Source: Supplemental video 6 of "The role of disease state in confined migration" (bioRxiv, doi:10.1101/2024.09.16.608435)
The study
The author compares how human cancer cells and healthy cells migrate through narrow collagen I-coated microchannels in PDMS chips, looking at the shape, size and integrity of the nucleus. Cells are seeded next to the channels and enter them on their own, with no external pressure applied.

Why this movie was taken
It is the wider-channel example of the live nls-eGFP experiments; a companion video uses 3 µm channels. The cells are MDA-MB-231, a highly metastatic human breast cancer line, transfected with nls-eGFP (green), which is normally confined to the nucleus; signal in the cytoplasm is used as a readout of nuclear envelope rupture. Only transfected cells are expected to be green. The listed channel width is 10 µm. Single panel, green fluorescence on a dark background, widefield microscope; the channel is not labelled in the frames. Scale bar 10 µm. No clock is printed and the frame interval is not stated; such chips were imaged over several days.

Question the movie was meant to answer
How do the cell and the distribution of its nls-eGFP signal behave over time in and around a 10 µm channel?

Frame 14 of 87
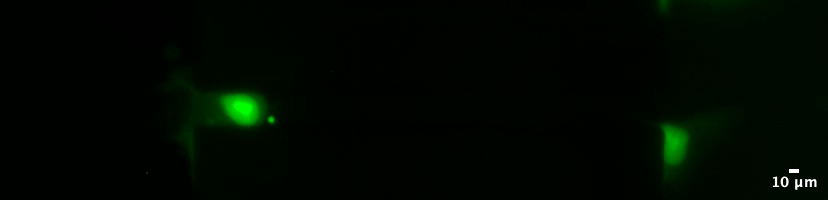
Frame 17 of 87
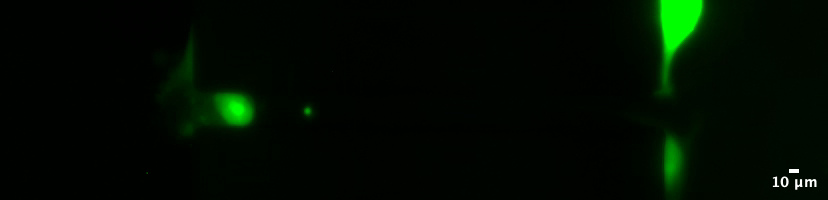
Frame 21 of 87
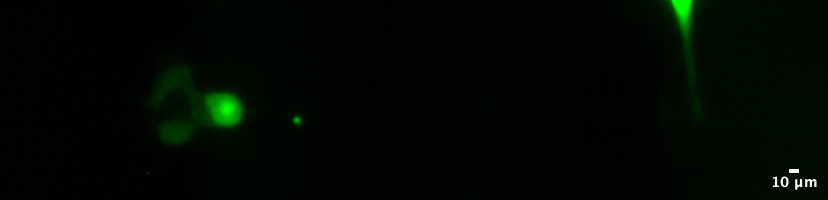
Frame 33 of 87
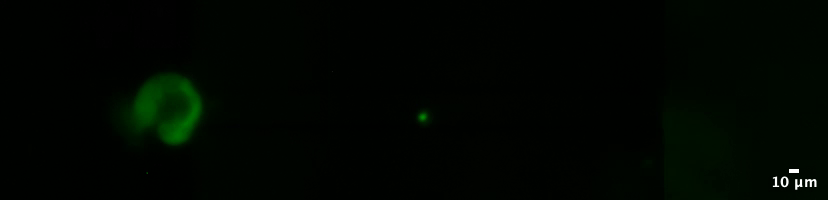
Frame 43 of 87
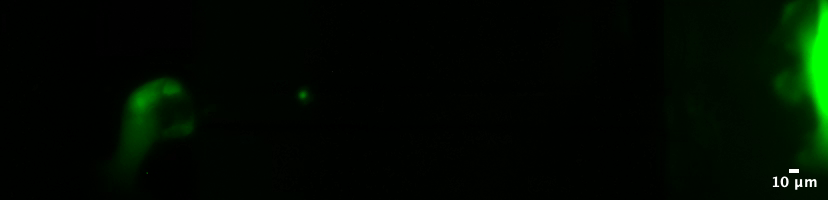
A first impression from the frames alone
The leading cell forms a C around a fixed round dark area: embrace of a neighbour, attempted engulfment, or a vacuole. Seen: two lobes grow on either side of a round dark area (17-25) and close into a C around it (28-37). One lobe swells (40), and the wrap opens after 43. Dim grainy material occupied that place earlier (13-17). Inference: the cell may be wrapping around a weakly labelled or unlabelled neighbour. Contact-driven wrapping, early cell-in-cell engulfment and trogocytosis are possibilities. A large vacuole or an unlabelled obstacle could make the same shape.

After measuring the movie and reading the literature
Exiting cell and nucleus bend around a still object
In one filmed event, a cancer cell leaving a 10 µm channel folds its body, and then its nucleus, around a dark round area that stays almost still at the channel mouth, then pulls free and becomes compact again; what the dark area is was not tested, but a barely labelled cell just ahead is the likeliest candidate.

This is one event, and the tests that would identify the dark area (transmitted light, a second whole-cell dye, z-stacks) cannot be run on a single green channel. Tracking the cell ahead into the dark area was tried and fails in frames 9-11, where the bright cell covers it.

What is seen is solid. The cell forms a C around a round dark area at the channel mouth. Over frames 17-41 its centre varies by about 2 px with radius near 16 px, while the nucleus advances about 60 px and the body folds round it from both sides. The centre shifts 8-10 px as the cell peels off at 43-44, and the C is then lost. A FUCCI cell leaving another 10 µm channel makes a similar C, but its dark centre travels 44 px with the cell. So the shape alone proves no obstacle; it is the stillness that favours an object outside the cell.

The first reader missed two things. The green cell is not the leader: a dim elongated object with a nucleus-like patch sits ahead of it in frames 1-9, and dim material appears outside as the bright cell arrives. A weakly labelled neighbour, or its remains, is the natural candidate, but an inference. And the nucleus itself bends: solidity falls from 0.97 to about 0.61 and is 0.97 after release.

The nuclear-to-cytoplasmic green ratio also dips, from 4-5 to under 2, and returns to about 3.6. This does not show rupture: it dips again to 2.2-2.3 in frames 54-58 without a disc, total signal falls throughout, and thickness and mask errors contribute. The dark core brightens with its rim, so its signal says nothing of its identity.

Engulfment is not supported: closure in depth is not shown, nothing is seen inside later, and the cell lets go. MDA-MB-231 are reported to form entotic structures once E-cadherin is added. A vacuole or a non-cell plug remains possible; later bright signal over the site argues only against a tall fixed post.

The printed bar makes the channel about 30 µm wide. Channel length is 471 px here and in the FUCCI movie, whose bar is three times longer. If the design is the same, the disc is about 10 µm: small for a whole rounded cell, reasonable for a compact or dying one.

The passages and figures examined do not mention the event; Figure 7A appears to show this cell just before. Nuclei bending around posts is the nearest opened result; a nucleus-sized body at a channel exit is what is left as new.

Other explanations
1. Vacuole or GFP-excluding zone inside the cell (about 20%). For: 1 FUCCI exit shows a moving dark-centred ring at the cell front; frames 10-11 show darker zones in this cell's front; the centre shifts with the cell at 43-44. Against: still through frames 17-41 while the nucleus advances about 60 px; open to the outside in many frames.
2. Non-cell object: debris, gel plug or PDMS irregularity (about 15%). For: fixed position, width like the channel (about 32 px). Against: the same cell later lies across the site with bright signal (99 at the disc site in frames 54-55), which argues against a tall fixed post but not against debris or passing above; dim cell-like material arrived there just before.
3. True engulfment, entosis or trogocytosis (about 5%). For: C body and crescent nucleus. Against: release without shown internalisation; the review reports that E-cadherin-deficient MDA-MB-231 form entotic structures once E-cadherin is expressed. Trogocytosis is untestable here.
4. Cell-intrinsic curl, blebbing or failed division (about 5%). For: two lobes, rounding, and later shape and ratio changes without a disc. Against: steady circular inner edge; nucleus is single and compact afterwards. Lobes alone can be exit spreading, as in the 3 µm movie.

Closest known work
Nearest opened: PMC9376816 (passages): nuclei, including MDA-MB-231, indent around about 1 µm posts and pass; rupture in about 5%. Same: nuclear indentation by an object, nucleus keeps going. Differs: slender artificial posts. Left as new: one apparent case of a nucleus bending around a nucleus-sized body, possibly a neighbour cell, at a channel exit.
PMC10907354 (passages): entosis review: outer cell wraps the inner and has a crescent nucleus; 12-18% of inner cells released; E-cadherin needed. Same: wrap and crescent nucleus. Differs: no internalisation shown here.
PMC5505699 (passages): mitotic entosis among adherent epithelial cells, including partly formed structures. Differs: epithelial lines, cell-in-cell formed.
PMC9632905 and PMC3409234 (abstract openings only): engulfment by senescent tumour cells and by LIP-expressing cells. Differ: engulfment, no channels.
Searches on collisions or wrapping at exits returned no matching report; a limited search.

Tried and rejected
Drift (hot pixel fixed). Repeated frames: real duplicates exist but the C spans many distinct frames. Disc carried by the cell in 17-41: rejected by centre fits; the same fit does follow a moving dark centre in the FUCCI movie. Printed scale bar: inconsistent with channel length. Envelope rupture from the ratio dip: dropped, because of thickness, overlap and mask errors and a second dip at 54-58 without a disc. Core brightness as a sign of a weak label: dropped, it follows the rim. A first disc tracker jumped to other places outside frames 16-46 and was replaced.

